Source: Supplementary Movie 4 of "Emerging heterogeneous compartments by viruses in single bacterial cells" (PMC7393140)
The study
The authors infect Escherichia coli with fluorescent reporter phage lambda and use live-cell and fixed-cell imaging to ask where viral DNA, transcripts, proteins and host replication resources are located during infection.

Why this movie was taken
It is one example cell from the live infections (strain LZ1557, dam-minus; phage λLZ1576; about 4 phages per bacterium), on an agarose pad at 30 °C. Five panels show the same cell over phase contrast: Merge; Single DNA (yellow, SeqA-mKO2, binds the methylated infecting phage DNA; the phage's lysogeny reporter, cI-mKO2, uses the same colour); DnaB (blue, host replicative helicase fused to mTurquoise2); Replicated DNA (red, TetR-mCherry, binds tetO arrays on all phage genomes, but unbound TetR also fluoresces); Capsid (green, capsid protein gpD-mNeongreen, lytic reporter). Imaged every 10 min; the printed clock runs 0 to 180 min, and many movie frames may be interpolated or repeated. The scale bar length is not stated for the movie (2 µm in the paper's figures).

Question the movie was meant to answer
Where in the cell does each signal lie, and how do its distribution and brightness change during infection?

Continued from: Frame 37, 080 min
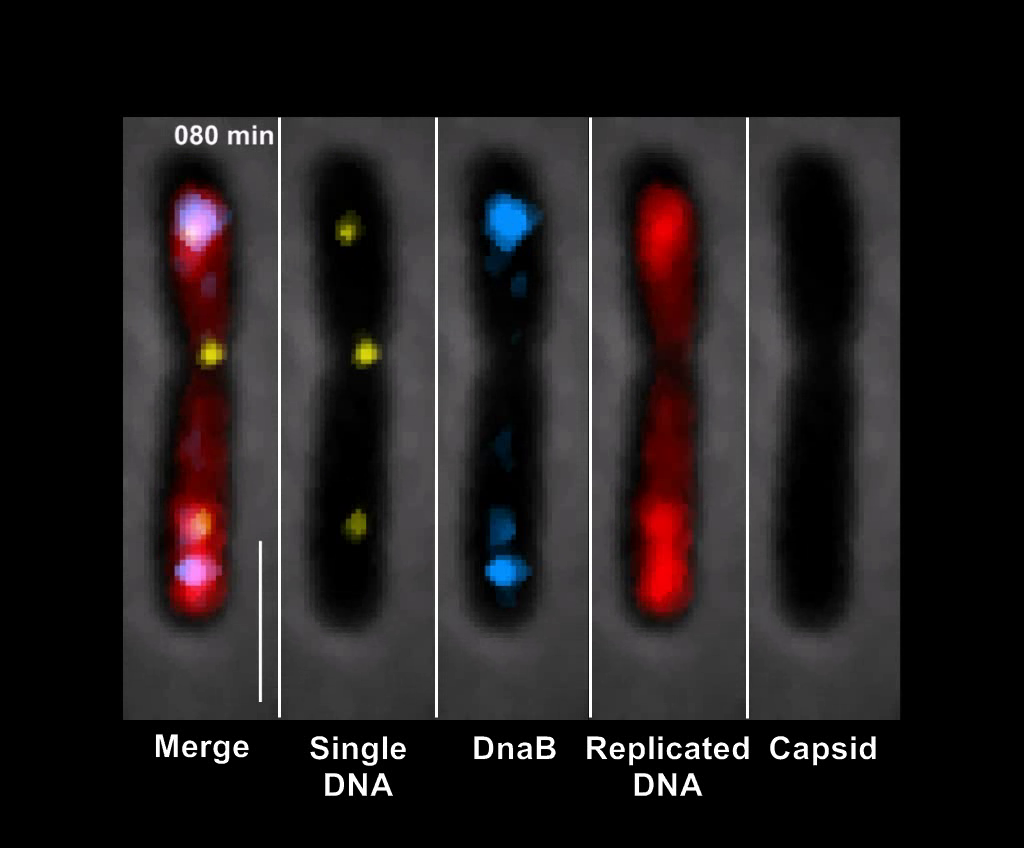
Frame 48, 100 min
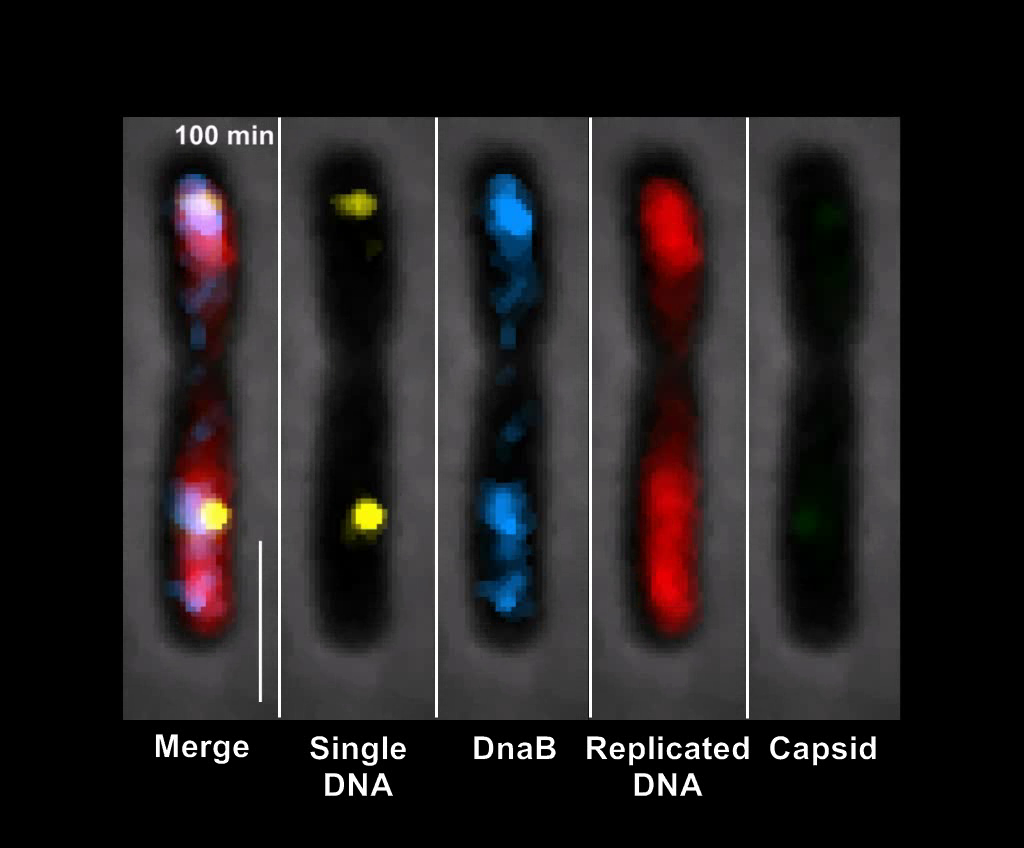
The lytic programme is now becoming detectable in both halves: the capsid reporter gpD shows its first signal, very faint and near background, with one weak spot in each half. Both spots lie within the TetR zones, the one in the leading half beside the inner DnaB lobe. This hints that capsid protein gathers where phage DNA is copied, though weak spots at one time point cannot separate assembly from noise.

Phage replication has meanwhile spread in the leading half. TetR's two lobes have joined into one long zone, and the inner DnaB lobe, small at 90 min, has brightened while the outer one dimmed, so it is now the stronger, supporting more than one replication centre. The SeqA focus at the constriction was replaced at 90 min by one inside this half, then by a single very bright focus at the inner lobe. Probably the unengaged DNA moved in and joined the resident focus, though identity remains unproven.

In the lagging half, the TetR zone has grown by roughly a quarter since 80 min without a brighter peak, so λ DNA there is occupying more of the cell, and DnaB trails inward. The compact SeqA signals still give no hint of cI expression.

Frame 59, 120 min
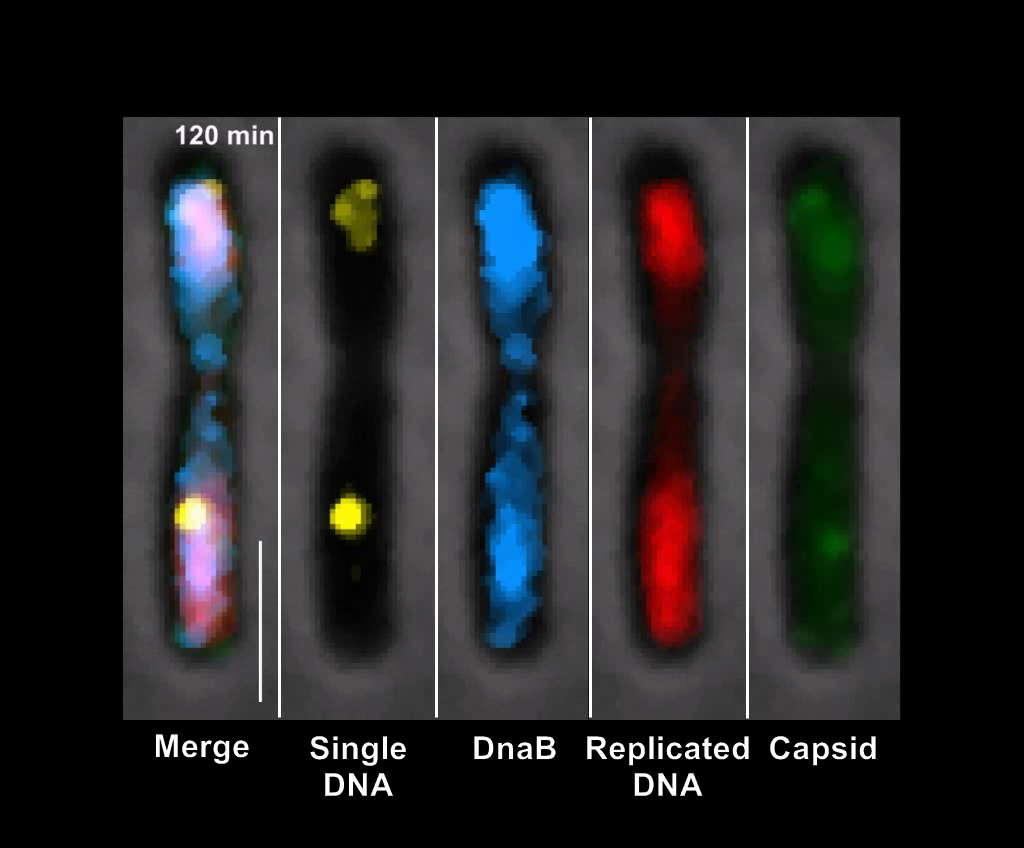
The lytic programme is now clearly on in both halves: gpD rises from near background through a faint general glow at 110 min to an unmistakable signal. The halves hold similar totals, but gpD is denser in the shorter, formerly lagging half, where two broad patches overlap the DnaB and TetR zone. The other half has a more diffuse signal with one compact spot inside its TetR zone. Capsid protein is therefore enriched near replicated DNA, perhaps where heads assemble, although diffuse gpD shows that much is not localised.

In the formerly lagging half, DnaB more than doubles and forms a very bright mass while TetR stays compact near the pole, so helicase may be concentrating on an actively copied pool. Fainter DnaB signal now reaches the constriction from both sides, beyond strong TetR. It may be unbound, on host DNA or partly background, because this channel's field-wide glow is already rising by this time in uninfected cells of the same strain. The other half's two DnaB lobes have merged, so they were not lasting separate centres.

One bright SeqA focus persists there; the opposite polar signal broadens into a dim patch. Early lysogeny-reporter mKO2 is possible, but its confinement to the phage DNA zone also fits dispersed SeqA-marked DNA.

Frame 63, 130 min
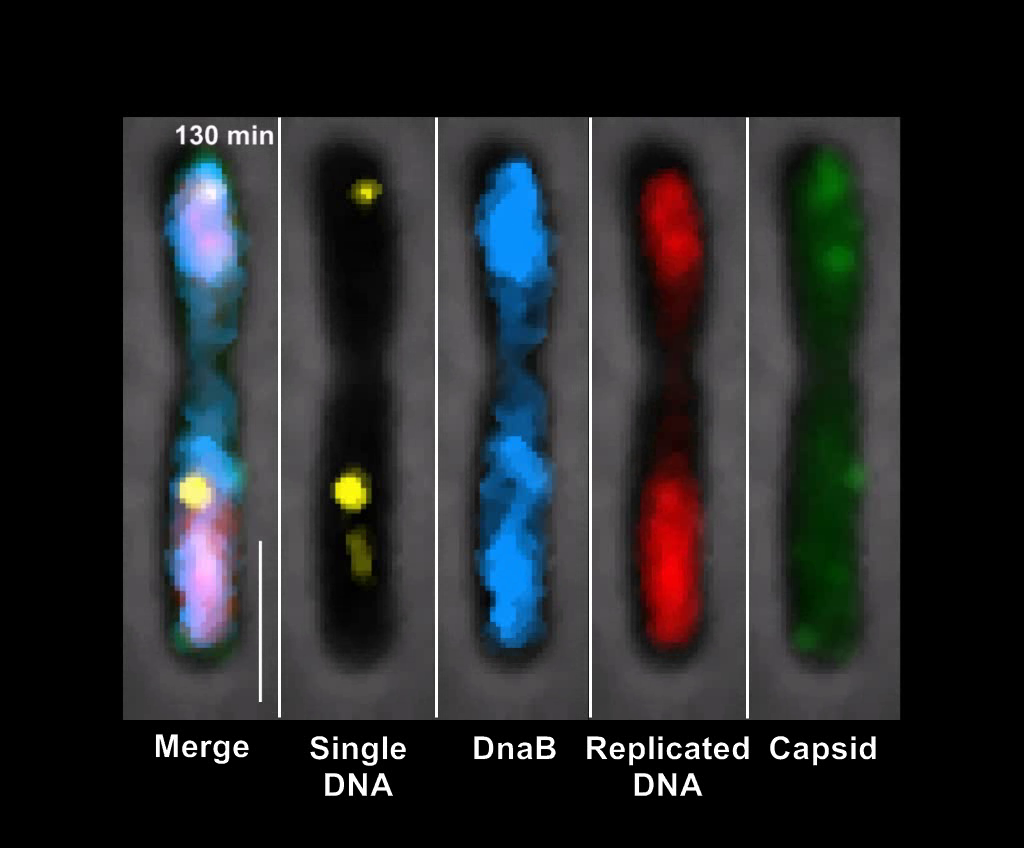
Late lytic expression continues to rise in both halves, and capsid protein is gathering into compact spots. In the formerly lagging half, gpD's broad patches have sharpened into one spot near the pole and another beside the inner TetR peak, probably where heads are accumulating or assembling. In the other half, diffuse gpD has risen, but the spot inside the TetR zone is gone; weak spots now sit at that zone's margins, one by the cell edge and one near the old pole. My link between capsid and replicated DNA therefore holds only loosely, and capsid may partly sit around the DNA pool.

DnaB remains massed in the first half and has strengthened in the second, including a lobe beyond strong TetR, so phage replication probably continues alongside late expression.

The dim SeqA patch has shrunk to a polar focus, weakening the case for cI, which should persist and spread. A faint streak now accompanies the other half's bright focus, perhaps separated marked DNA.

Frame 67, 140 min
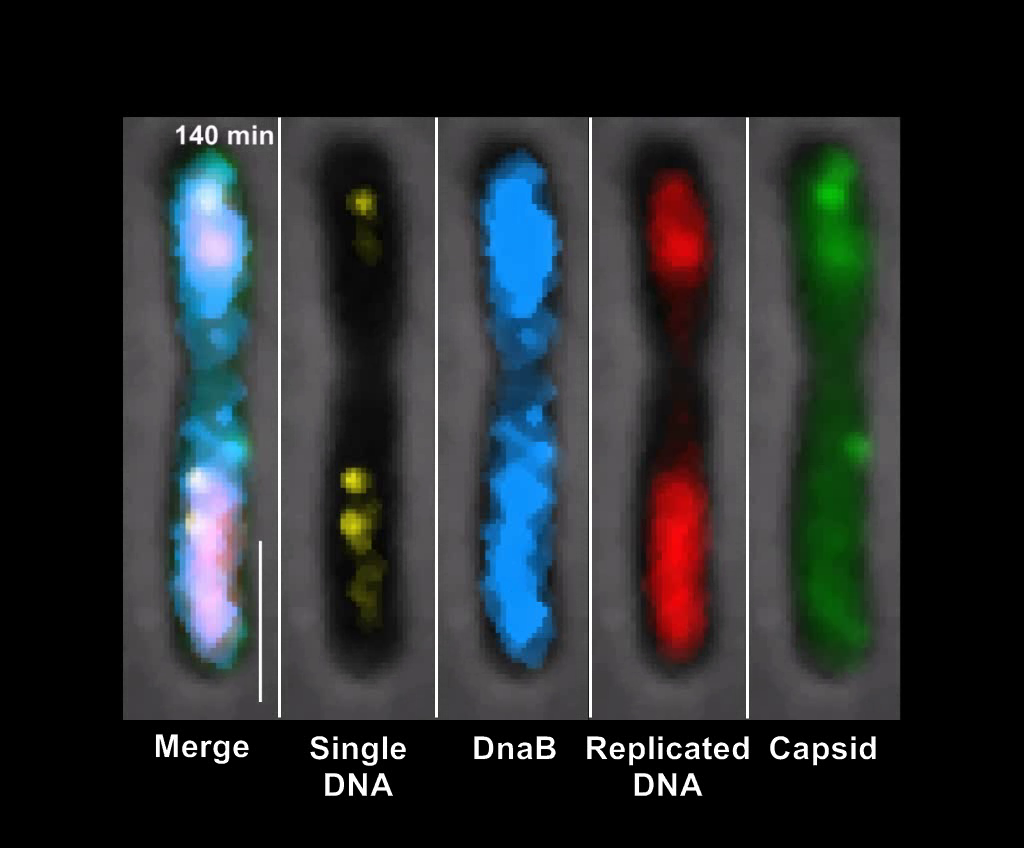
Lytic expression keeps building in both halves, with capsid protein both spreading and accumulating at particular sites. In the formerly lagging half, gpD's polar spot brightens strongly near SeqA, outside the TetR peak, while its inner spot broadens into a patch overlapping that peak. In the other half, diffuse gpD rises and the old-pole spot gives way to a faint band, but the edge spot beyond strong TetR persists and brightens. That persistence suggests a real accumulation, perhaps of heads or unassembled protein, and supports capsid gathering partly outside the DNA pool.

DnaB now covers nearly all of both TetR zones and extends toward midcell, consistent with continuing replication, although display saturation hides its peaks.

The very bright SeqA focus is replaced by two dimmer foci and a longer faint streak, fitting separation of clustered marked DNA and supporting my suggestion that it was composite. Faint mKO2 stays inside TetR zones, so cI expression remains unproven. Neither half has visibly lysed.

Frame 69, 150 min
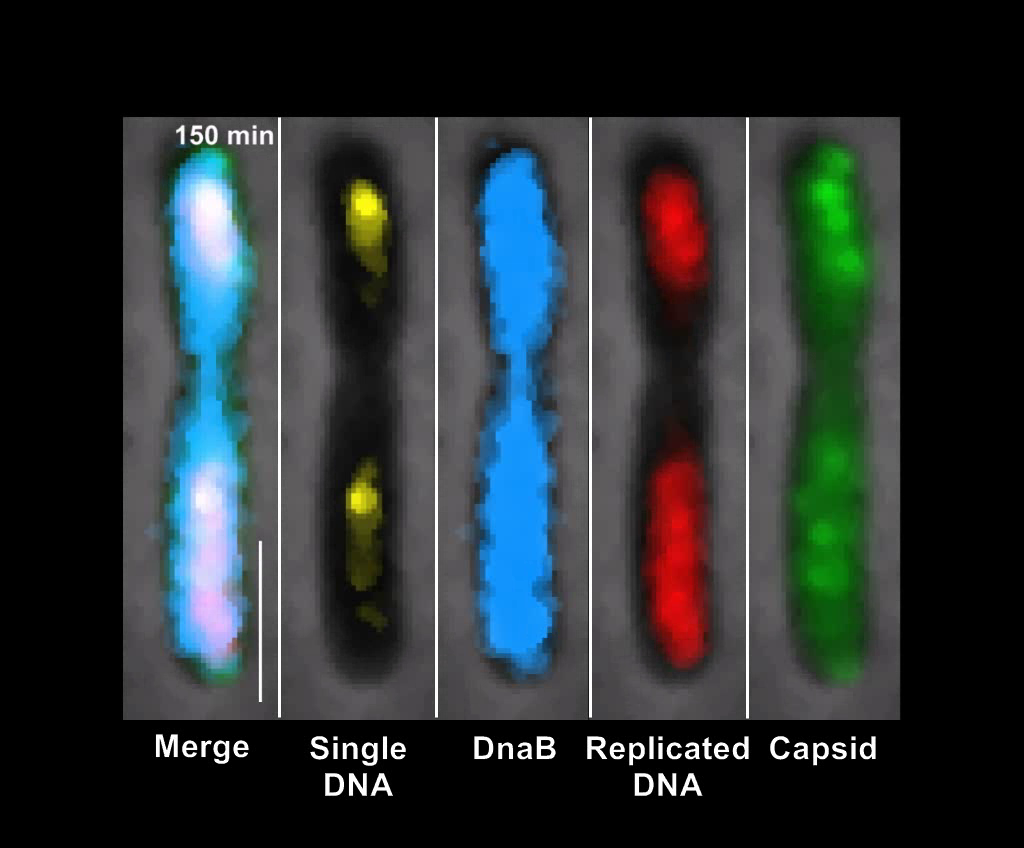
Late lytic expression continues in both halves, with capsid protein now collecting at more sites. In the formerly lagging half, gpD keeps its polar accumulation and gains a bright spot near the cell edge at the inner end of the TetR zone. In the other half, several weaker spots appear, two well inside the TetR zone. The edge spot beyond strong TetR is no longer at the edge; it may have dispersed or moved inward, so that site is not a fixed store. Fainter gpD also appears at both pole tips, outside the DNA pools.

DnaB signal now fills both halves and crosses the constriction, well beyond TetR. This need not mean more helicase: in uninfected cells of this strain the same channel brightens late across the whole field while the cells gain nothing over their surroundings, and a weak glow now appears outside this cell too. Saturation hides any remaining peaks at the phage DNA.

The mKO2 signal strengthens more than fourfold inside the formerly lagging half's TetR zone, while the other half's two foci give way to one with a longer streak. New methylation cannot explain the gain, and mCherry spillover is unlikely because TetR hardly changes. Weak SeqA binding to abundant unmethylated DNA, regrouped marked DNA, or the lysogeny reporter could contribute. Lysis is not visible.

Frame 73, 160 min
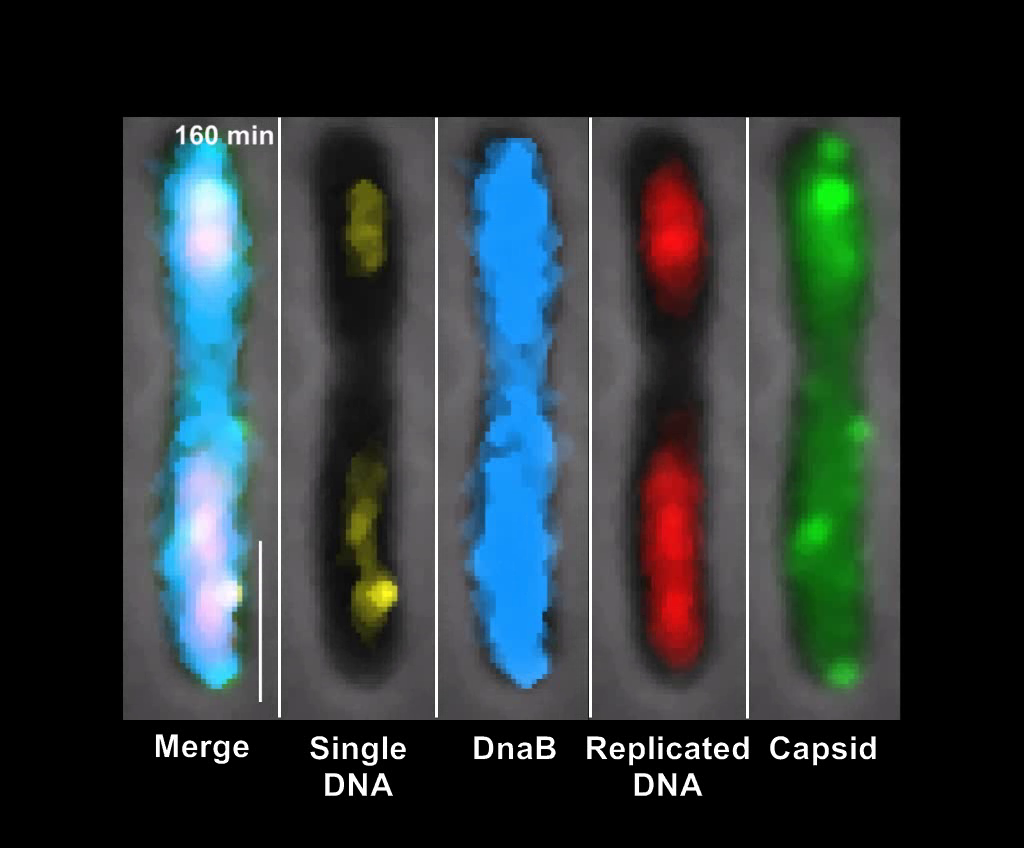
Late lytic expression continues, and both halves now gather capsid protein into fewer, brighter spots, several of them at the edge of the phage DNA pool. In the formerly lagging half, gpD concentrates in one very bright spot at the outer end of the TetR zone, away from its peak, with a weaker one at the pole tip. In the other half, diffuse gpD rises and spots lie along the zone's side, at the old pole, and again by the cell edge toward the constriction, on the side where one was seen until 140 min. Heads may be collecting there, but gpD aggregates would look similar.

DnaB stays saturated and covers more of the constriction, while the glow outside the cell also grows. Rising background could therefore account for much of the change, and it does not establish a higher helicase level.

The mKO2 signal in the formerly lagging half fades by about 40% to a dim patch, while the other half's rises by about half, so the cell's total is unchanged and gives no sign of steadily accumulating cI reporter in this step. The other half's focus now lies nearer the old pole at the cell edge, joined to a streak along the TetR zone; marked DNA may have moved, though identity is unproven. Neither half has lysed.

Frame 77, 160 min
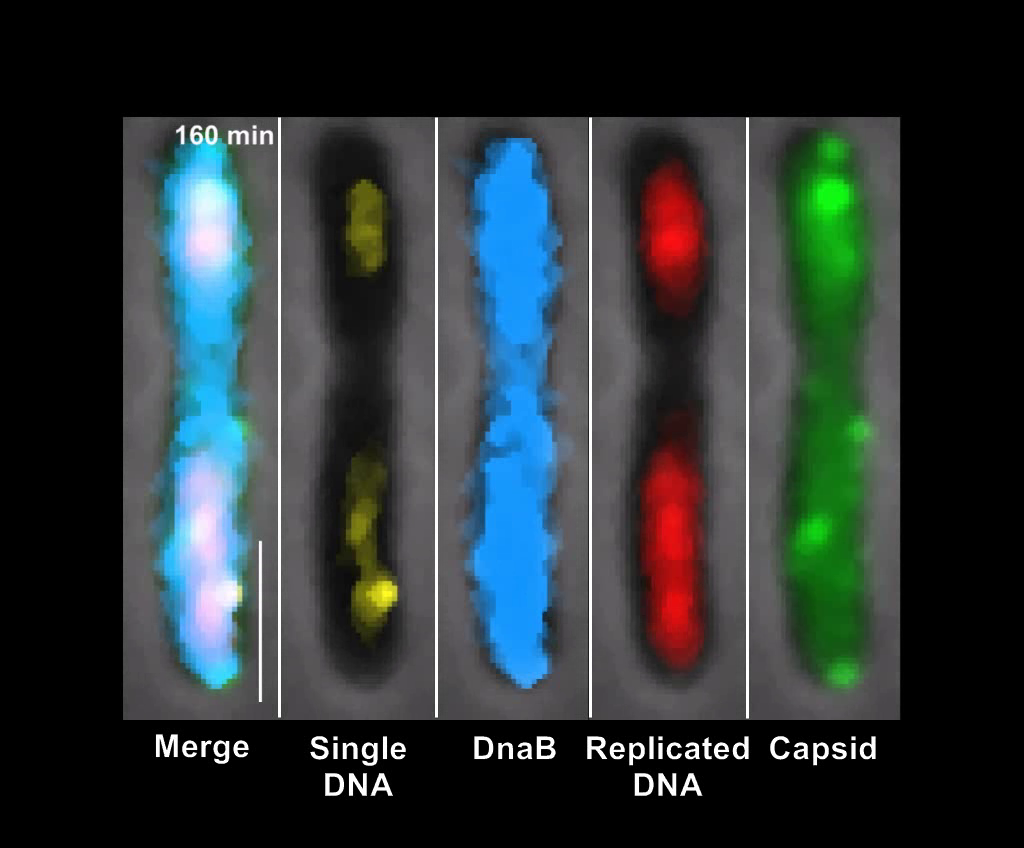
The infected cell shows no new step, because the same 160 min time point is held on screen. The unchanged gpD spots and mKO2 focus therefore do not show that heads or marked DNA have stopped moving, and the intact outline adds no evidence of delayed lysis.

The held image does show how differently the phage components are spread. Replicated λ DNA forms two separate TetR pools, one in each half, with almost no signal at the constriction, whereas diffuse gpD extends through it. Phage DNA thus stays compartmentalised while free capsid protein occupies much more of the cell. DnaB signal crosses the constriction too, but this saturated channel also carries a rising glow outside the cell, so helicase cannot be placed there with confidence. Each pool was probably founded by the genomes that entered its own half. Protein signal at the constriction does not prove the halves share cytoplasm, since a thin septum would be hard to resolve. The 170 min image will test whether the gpD spots persist or the cell lyses.

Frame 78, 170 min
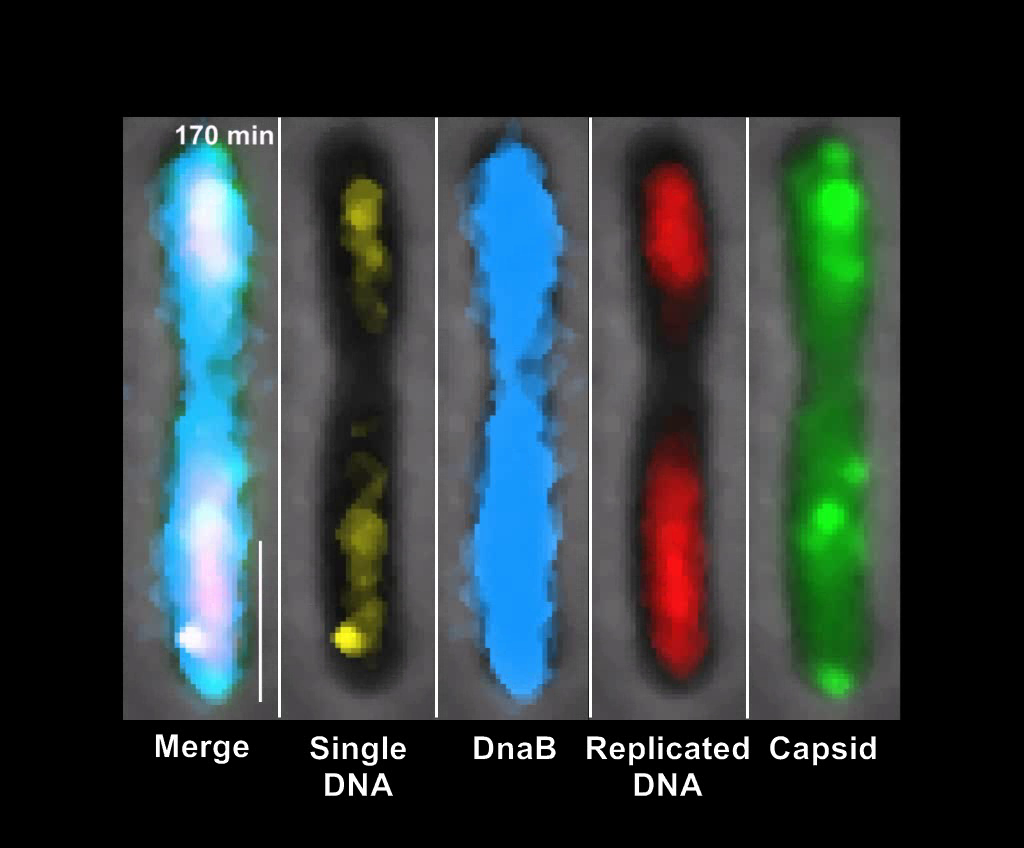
Late lytic expression continues without visible lysis, and some capsid clusters are proving lasting. In the formerly lagging half, a bright gpD spot near the pole has been present since 140 min, and the weaker one at the pole tip since 150 min. The bright spot now lies within strong TetR, which has extended poleward, so its position at the pool's edge was not fixed. In the other half, three spots keep a similar arrangement, with the inner and polar ones brighter, consistent with growing collections of heads or gpD aggregates.

The mKO2 signal recovers by about half and lengthens in the formerly lagging half, and in both halves it now runs along much of the replicated DNA. TetR's total barely changes, so mCherry spillover is unlikely, and the gpD spots at the pole tips carry no mKO2, which argues against gpD spillover. SeqA bound weakly to abundant unmethylated λ DNA would fit this pattern. Lysogeny-reporter mKO2 is not excluded, but in this group's earlier phages it was made separately from CI (PMC5303824), so it would not be expected to mark operators.

The other half's bright focus now lies at the opposite cell edge nearer the old pole, beside rather than within strongest TetR; marked DNA is probably mobile, if this is the same focus. DnaB remains saturated.

